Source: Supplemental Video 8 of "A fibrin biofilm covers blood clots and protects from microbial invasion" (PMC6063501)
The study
The authors examine what the outer face of a blood clot is made of where it meets air, using electron microscopy, confocal microscopy and surface-pressure measurements on blood, plasma and purified fibrinogen.

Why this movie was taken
It is one of a set of time courses comparing fibrinogen, fibrin monomers (polymerization blocked with the peptide GPRP) and polymerizing fibrin near the air-liquid interface. This one is the fibrinogen condition in human plasma, diluted by half and spiked with Alexa Fluor 488-fibrinogen (green, 25 µg/ml); it appears to be without added thrombin, though the methods do not spell this out for this file. A drop of about 30 µl sits in an open slide well. Single 3D view built from confocal Z-stacks (40x oil objective, 29 slices of 0.7 µm); printed axes are X and Y 0-210 µm and Z 0-20 µm. The printed clock runs from 1 to 3,600 s. The methods give one stack every 60 s, but the file has 362 frames, so the true interval per frame is unsure.

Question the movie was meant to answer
How does the amount and position of labelled fibrinogen in the imaged volume near the air-liquid interface change, if at all, over one hour?

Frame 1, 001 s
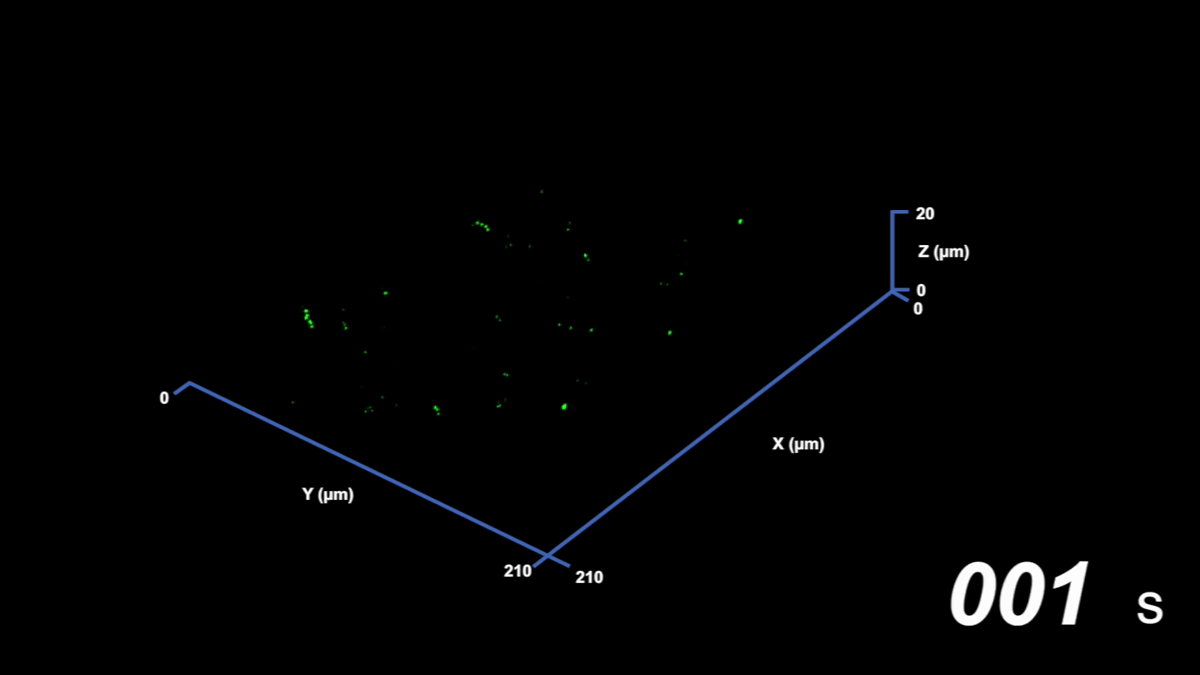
The system is cell-free human plasma, diluted by half, with an open surface to air. Its main actor here is fibrinogen, an elongated protein about 45 nm long made of two copies each of the Aα, Bβ and γ chains. It normally circulates dissolved. Thrombin clips off its fibrinopeptides, exposing knobs that fit holes on neighbouring molecules, so the resulting monomers assemble into fibres. Without thrombin, as appears to be the case here, fibrinogen should stay unassembled, but it is also surface-active and can adsorb where plasma meets air. The experiment asks whether uncleaved fibrinogen accumulates near that boundary over an hour, for comparison with blocked monomers and polymerizing fibrin.

At the start, the labelled fibrinogen forms no fibres, network or continuous surface layer. A few dozen scattered specks stand out, probably small aggregates, since single molecules are far below the resolution limit. The short rows of dots may each be one particle drifting between successive Z slices, so they are not evidence of strands. Most fibrinogen is presumably dispersed in solution, too dim to show at this display setting; the tracer is also only a small fraction of the plasma's own fibrinogen, so the dark volume is not empty of protein.

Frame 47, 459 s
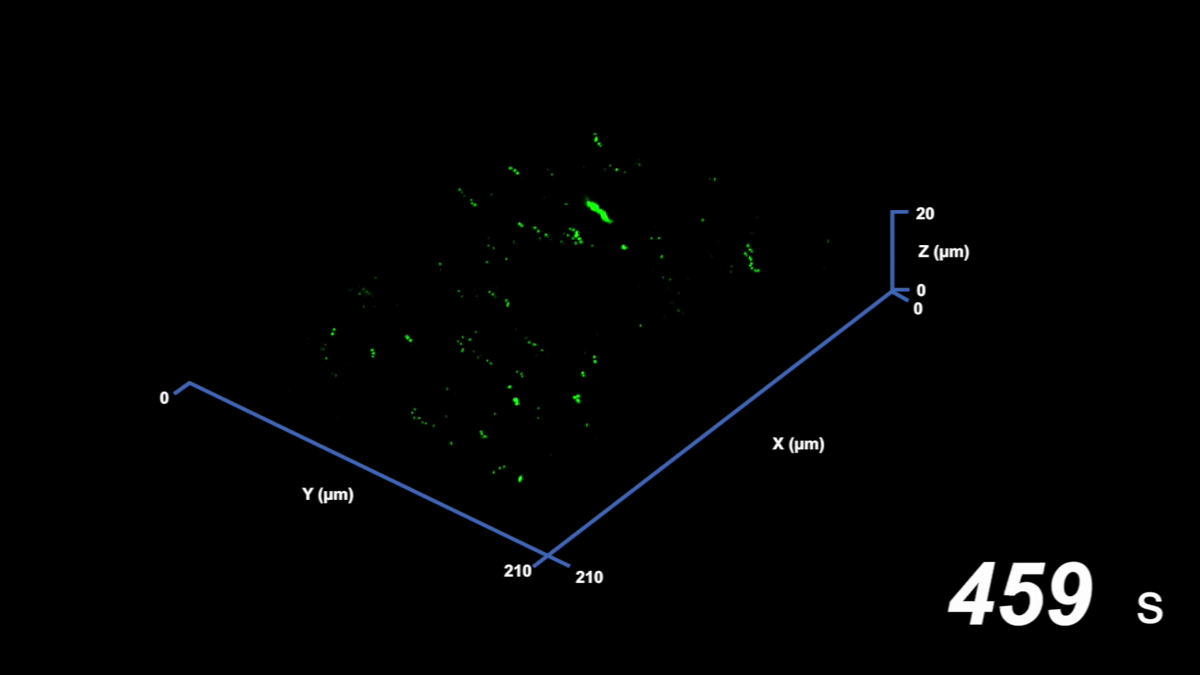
Fibrinogen remains largely unassembled over these first eight minutes: the labelled protein forms no branching network and no continuous sheet near the air boundary. Most aggregates keep changing position, which suggests that they are suspended in liquid plasma and not held in a gel. Diffusion could move submicron particles several micrometres between these views, and evaporation from the open drop probably adds flow.

Two aggregates behave differently. One lies at the X = 210 end of the near X edge from about 71 s and another at its X = 0 end from about 141-210 s. Both stay in view to 459 s, sliding the same way by the same amount, roughly 10-20 µm between 141 and 459 s for the first, and slowing as they go. They are probably held on one surface that is still settling, such as the drop's boundary, although stage drift would look the same.

More specks are visible at 459 s than at the start (about 80 against 30-40), mostly from the stack that appears at about 420 s, so the rise could reflect a passing cluster, slow aggregation or early accumulation. A large bright body present at 80 s is absent from 150 to 310 s, and a similar one is present at 379 and 459 s, which fits drifting aggregates better than a growing fibre. A dim adsorbed film could still go undetected.

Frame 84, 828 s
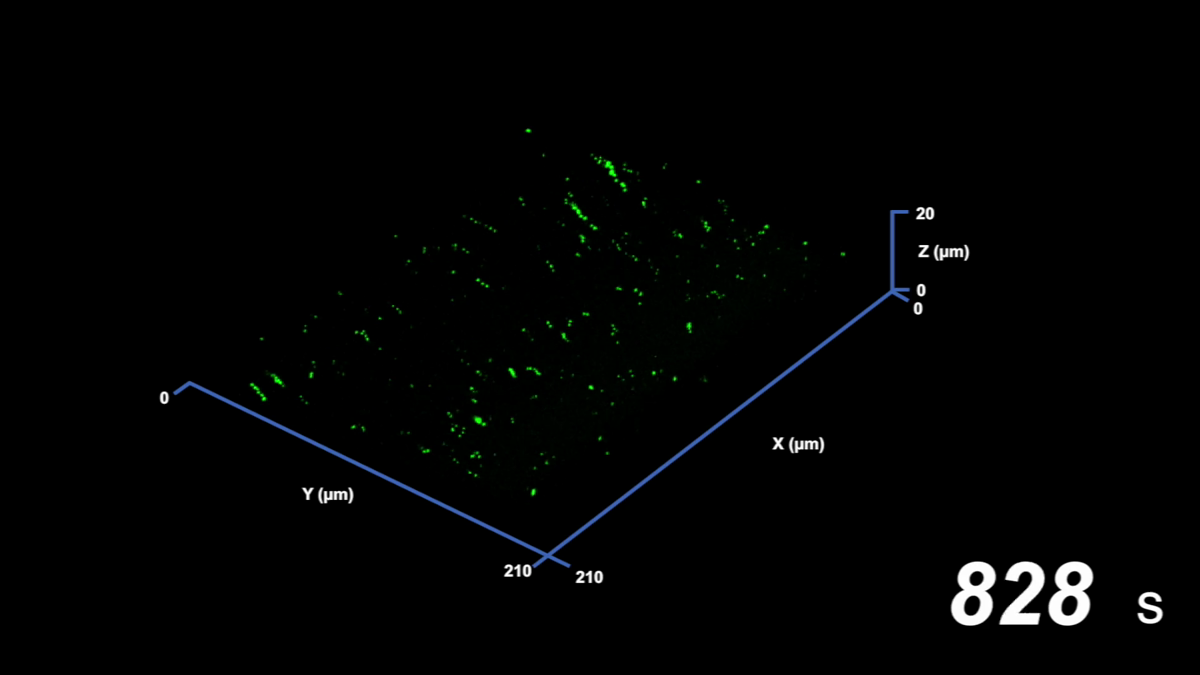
Labelled fibrinogen is becoming more abundant in the imaged volume, still without polymerizing. Aggregates stay fairly sparse to about 579 s, then increase, most clearly from 708 s, and by 828 s occupy more of the field, including edges that were nearly empty at 459 s. This makes a single passing cluster a weaker explanation for the earlier rise. A very faint haze also appears behind the field's near side from about 700 s, perhaps dissolved or surface-adsorbed fibrinogen approaching detectability.

Slow aggregation, surface capture or evaporative concentration could each contribute. Evaporation could also reshape the drop's surface, changing how much plasma lies in the volume without any change in the fibrinogen itself.

Most aggregates rearrange between stacks, consistent with liquid plasma. The two at opposite ends of the near X edge still do not: they keep their spacing and slide together by roughly 10 µm more, ever more slowly, as expected on a settling surface. The unchanged pattern from 768 to 828 s is one stack shown for about 70 s, so it is not evidence of gelation. No branching fibres or continuous film is visible.

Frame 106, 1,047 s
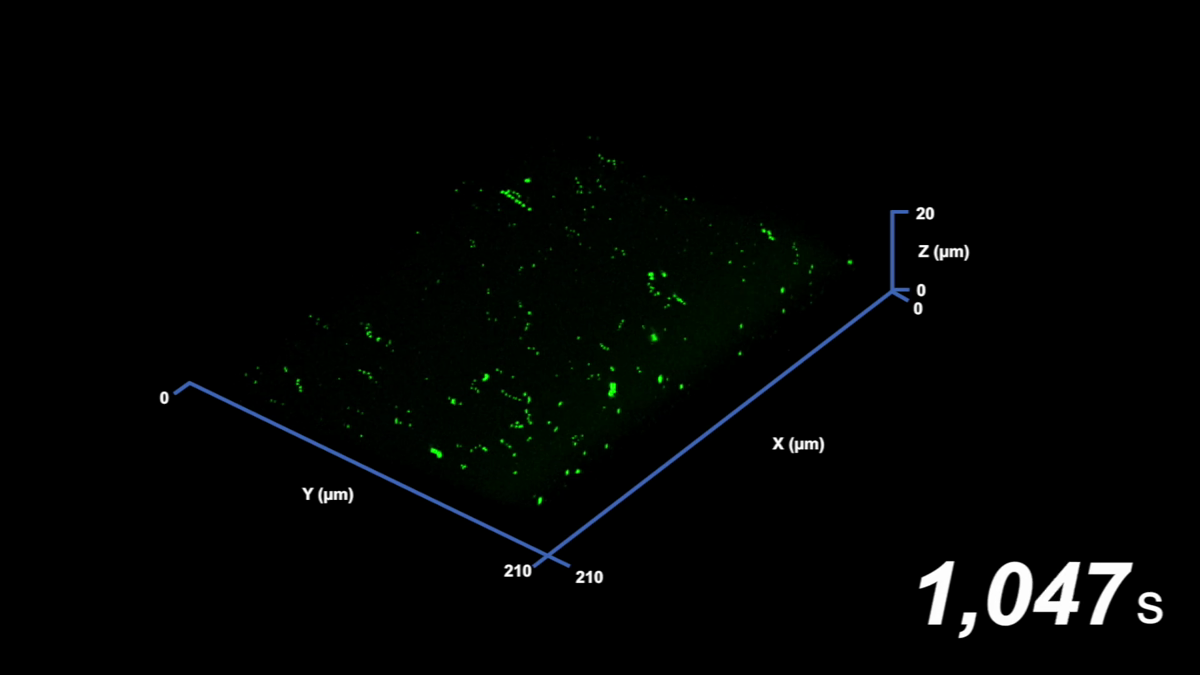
Fibrinogen is now building up as a diffuse signal as well as in aggregates, still without fibres. The faint haze noted earlier strengthens with every stack, about three- to fourfold between the 838 s and 1,047 s stacks, and spreads from the near X edge across much of the field. Aggregates show no matching steady rise. In the study's companion movies, fibrinogen or fibrin forms an upright sheet along this same edge, so the air boundary probably stands there, steep to the focal plane. Haze reaching tens of micrometres behind it is then likelier to be dissolved or very fine fibrinogen in the nearby plasma than an adsorbed film. Evaporative concentration could raise it; a shifting drop surface would look similar.

Most aggregates still rearrange between distinct stacks, as expected in liquid plasma. The specks at opposite ends of the near X edge remain, still moving together but only about 4-6 µm since 828 s, and a few others now keep station with them. They are probably held on a shared surface that is coming to rest, although stage drift could also move them together.

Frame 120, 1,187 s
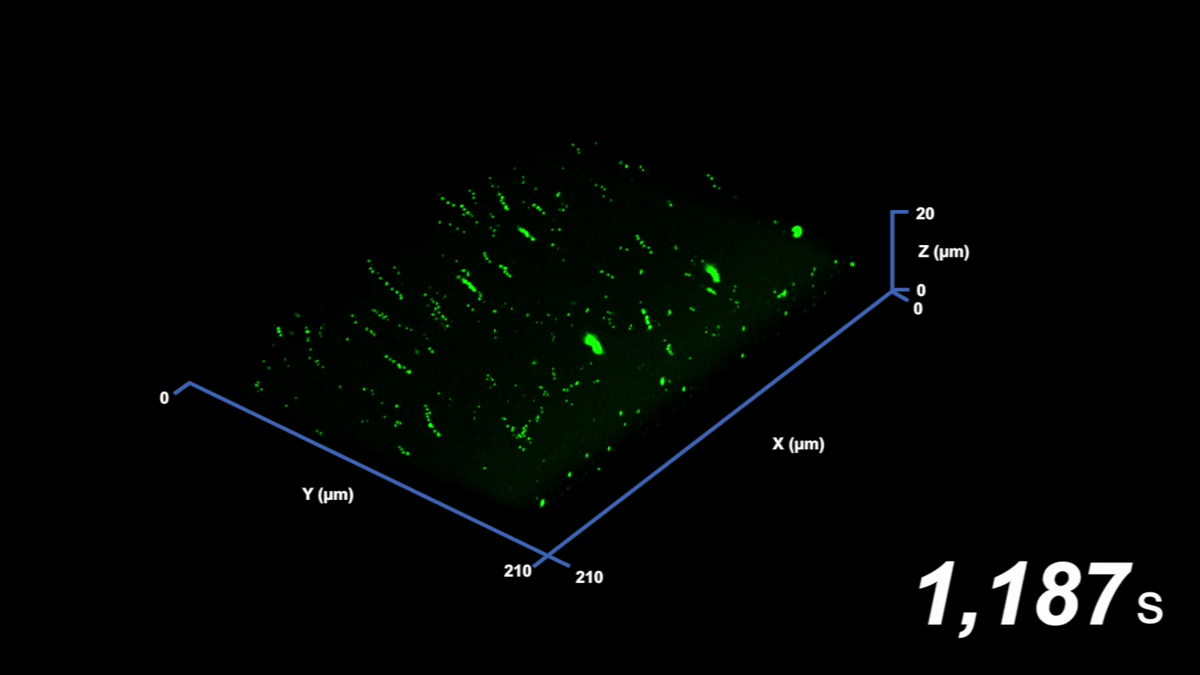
Fibrinogen now appears in two states: aggregates carried by liquid plasma and a growing population held along the near X edge. About ten or more specks there keep their relative positions from 1,047 to 1,187 s, shifting together by only 1.5-2 µm. This strengthens the idea of a shared surface, probably the drop's air boundary, where companion movies of the study show an upright protein sheet. Stage drift could explain the common shift. The haze behind the edge also deepens, by more than half, and reaches further into the field, where free aggregates drift through it, so it is probably fibrinogen in the plasma.

Away from that edge, aggregates rearrange between distinct stacks, and by 1,187 s many leave roughly parallel dotted trails, suggesting plasma flow carried them during the Z scan. Three large bodies at 1,187 s have no clear counterparts in the preceding stack, so they probably drifted in. With free movement and no branching network, the bulk plasma shows no sign of gelling.

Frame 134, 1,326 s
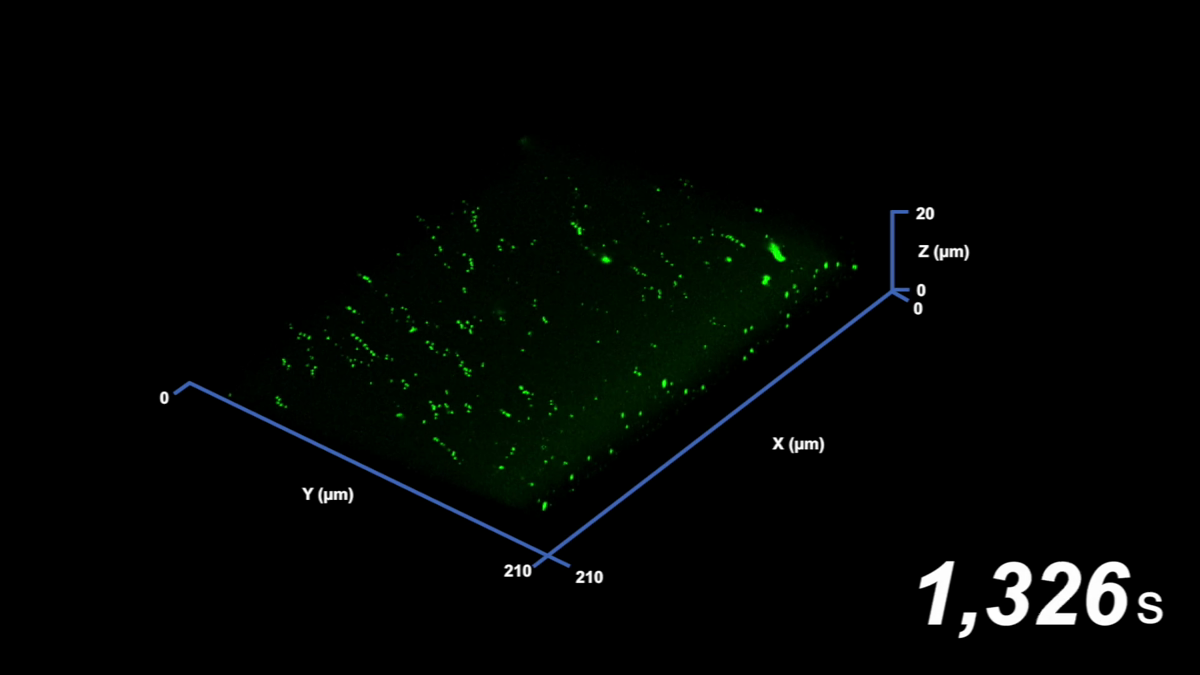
Labelled fibrinogen keeps gathering where part of it is already held, while the rest still moves through liquid plasma. The haze strengthens by about a fifth behind the near X edge. About ten specks along that edge keep their spacing and again shift together, by roughly 1.5-2 µm, while others, absent at 1,187 s, now lie among them. These may be aggregates newly captured at the air boundary, though a moving drop surface could also expose them, and the shared shift fits either slow settling of that surface or stage drift.

Elsewhere the aggregates rearrange completely between stacks. Of the three large bodies, similar ones appear in new positions by 1,257 s, but only one prominent body remains by 1,326 s, so they probably drift through. The long parallel trails become shorter, suggesting that flow is unsteady. Only three distinct stacks occur here, each repeated for about 70 s, so unchanged patterns within them do not show gelation. No fibres form.

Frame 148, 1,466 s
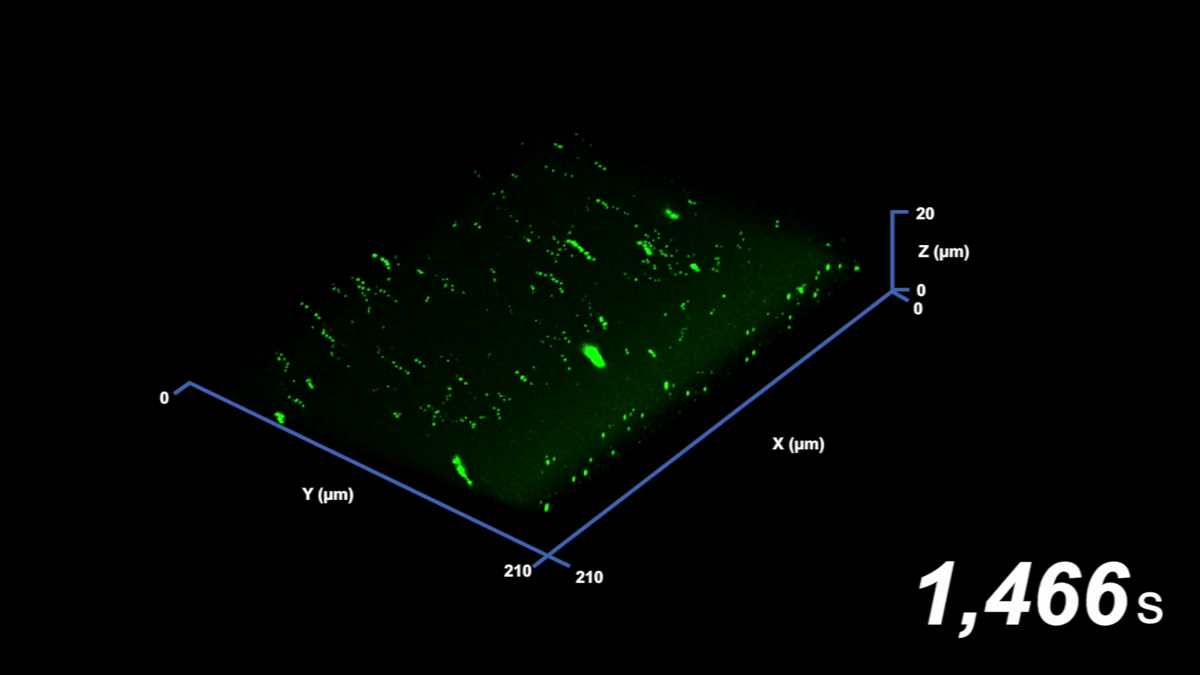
Fibrinogen continues to concentrate beside the near X edge, and the diffuse signal there is now its clearest so far, up by about half since 1,326 s. It forms a broad band that fades over roughly 50-100 µm into the drop while the opposite side stays dark. That graded depth fits dissolved or very fine fibrinogen enriched in the plasma behind the air boundary better than a thin adsorbed layer. Evaporation at the boundary could concentrate it there, although uneven focus or illumination could also grade the signal.

Along the edge itself, the held specks keep their spacing and shift together by only 1-1.5 µm. Most appear as compact points rather than dotted trails, as expected if they barely move during a Z scan. A few new specks join them, probably captured or newly exposed.

Beyond the edge, aggregates rearrange with each new stack. Several large bodies, including one near mid-field, appear by 1,466 s without clear predecessors, so drift is likelier than local growth. The plasma remains fluid, with no fibre network.

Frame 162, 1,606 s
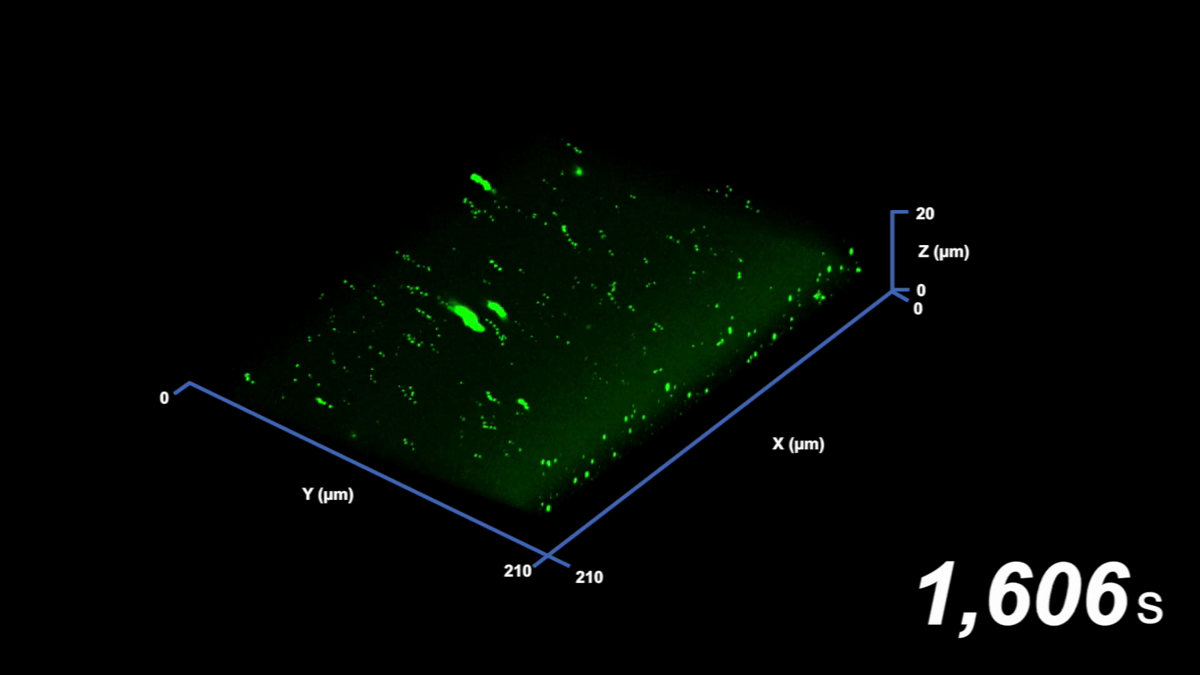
The plasma still flows past a growing zone where fibrinogen is held. Two large aggregates side by side near mid-field in the 1,536 s stack have a similar pair as their likely counterparts at 1,606 s, roughly 40-45 µm further from the near X edge. If they are the same bodies, flow carried them at about 0.6 µm/s, away from the presumed air boundary. That direction matches the long axis of many dotted trails, supporting the earlier reading that trails record drift during the Z scan. Evaporation or surface-tension gradients probably drive this flow; diffusion would hardly move such large bodies together this far.

Along the near X edge, the held specks keep their spacing and shift by only about 1 µm, and more lie among them by 1,606 s, about 60 against 40 at 1,466 s. Capture at the boundary could explain this, as could newly exposed surface. The diffuse signal behind them rises by about a third and reaches further inward, while free aggregates still drift through it. No fibres link the aggregates, so polymerization remains unsupported.

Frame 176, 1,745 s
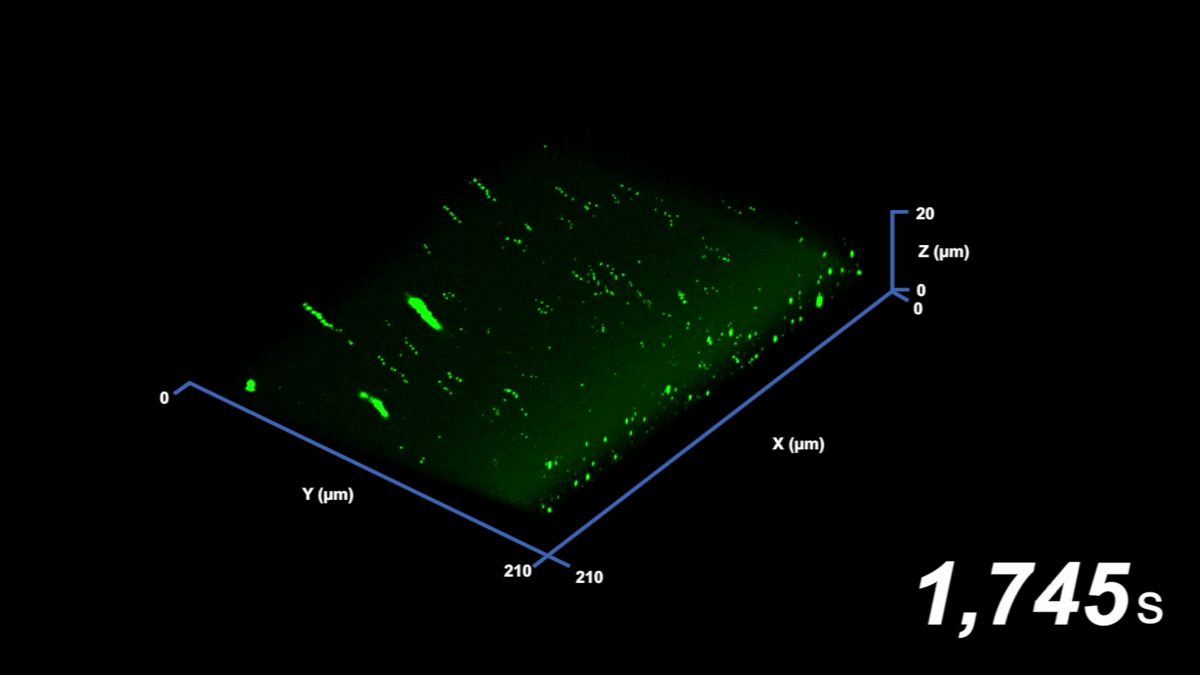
Fluid plasma keeps carrying fibrinogen aggregates past the zone where others are held, and one large aggregate now appears to have joined that zone. An irregular clump already lies near the X = 0 end of the near X edge at 1,606 s, where the preceding stack showed two smeared groups. By 1,675 s it is a compact bright body in nearly the same place, and it stays there at 1,745 s, while large bodies elsewhere move or vanish. Capture at the air boundary, with the aggregate settling or the groups merging there, would explain this, although the clump could also be a different body.

The paired bodies have likely counterparts another 45 µm or so from that edge by 1,675 s, then are gone, presumably out of the field. Other large bodies present at 1,675 s seem to follow a similar course by 1,745 s, so the flow is probably sustained. Some appear mid-field without upstream predecessors, perhaps entering from another depth.

The held specks keep their spacing, and a few more lie among them. The diffuse signal changes little, and no fibres form.

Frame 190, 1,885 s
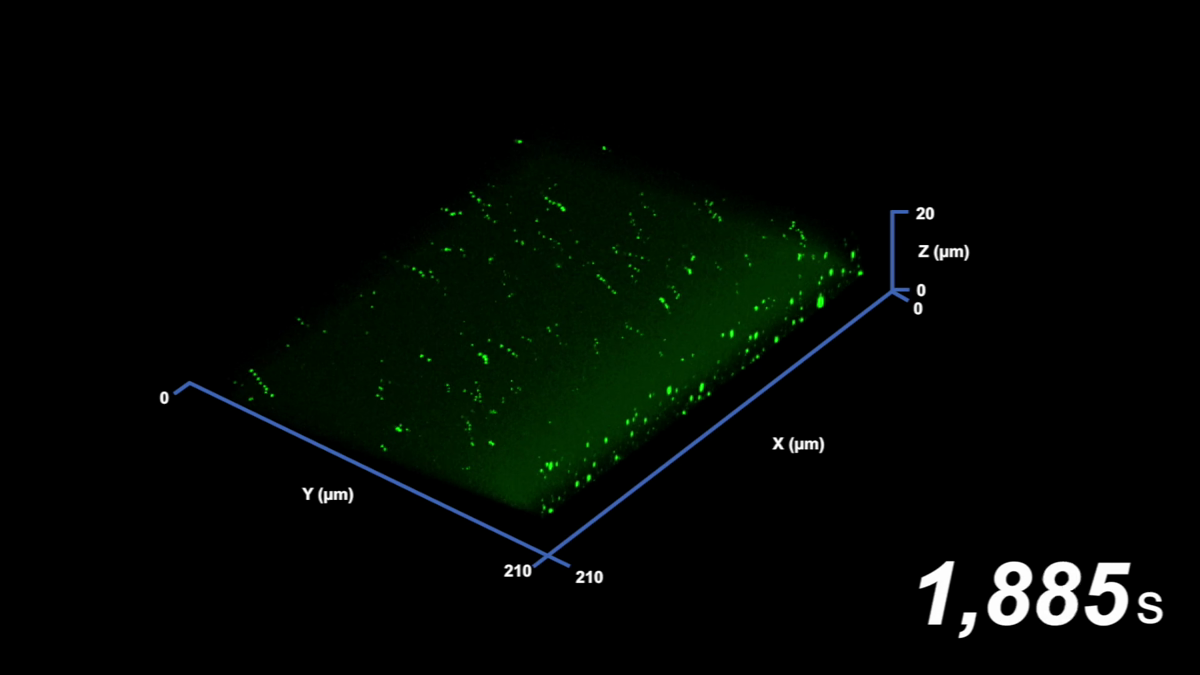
Flow continues to clear large fibrinogen aggregates from the volume while the held population near the X edge persists and grows slightly. By 1,815 s only two large bodies remain away from that edge. One could be a body from 1,745 s carried about 60 µm further from the near X edge, at about 0.9 µm/s, somewhat faster than the earlier pair; the other has no clear predecessor. Both are gone by 1,885 s, and since they lay close to the downstream side, they probably left the field. No comparable bodies replace them, so large aggregates seem to arrive intermittently.

Along the near X edge, the compact body and the outermost specks stay in place, making lasting attachment likelier for that body. Another bright speck joins them by 1,885 s, either captured or newly exposed. Many specks further back in the haze change from stack to stack, so the haze lies mostly in plasma that moves freely, not in a film that holds aggregates. It deepens by about a tenth. No fibres form.

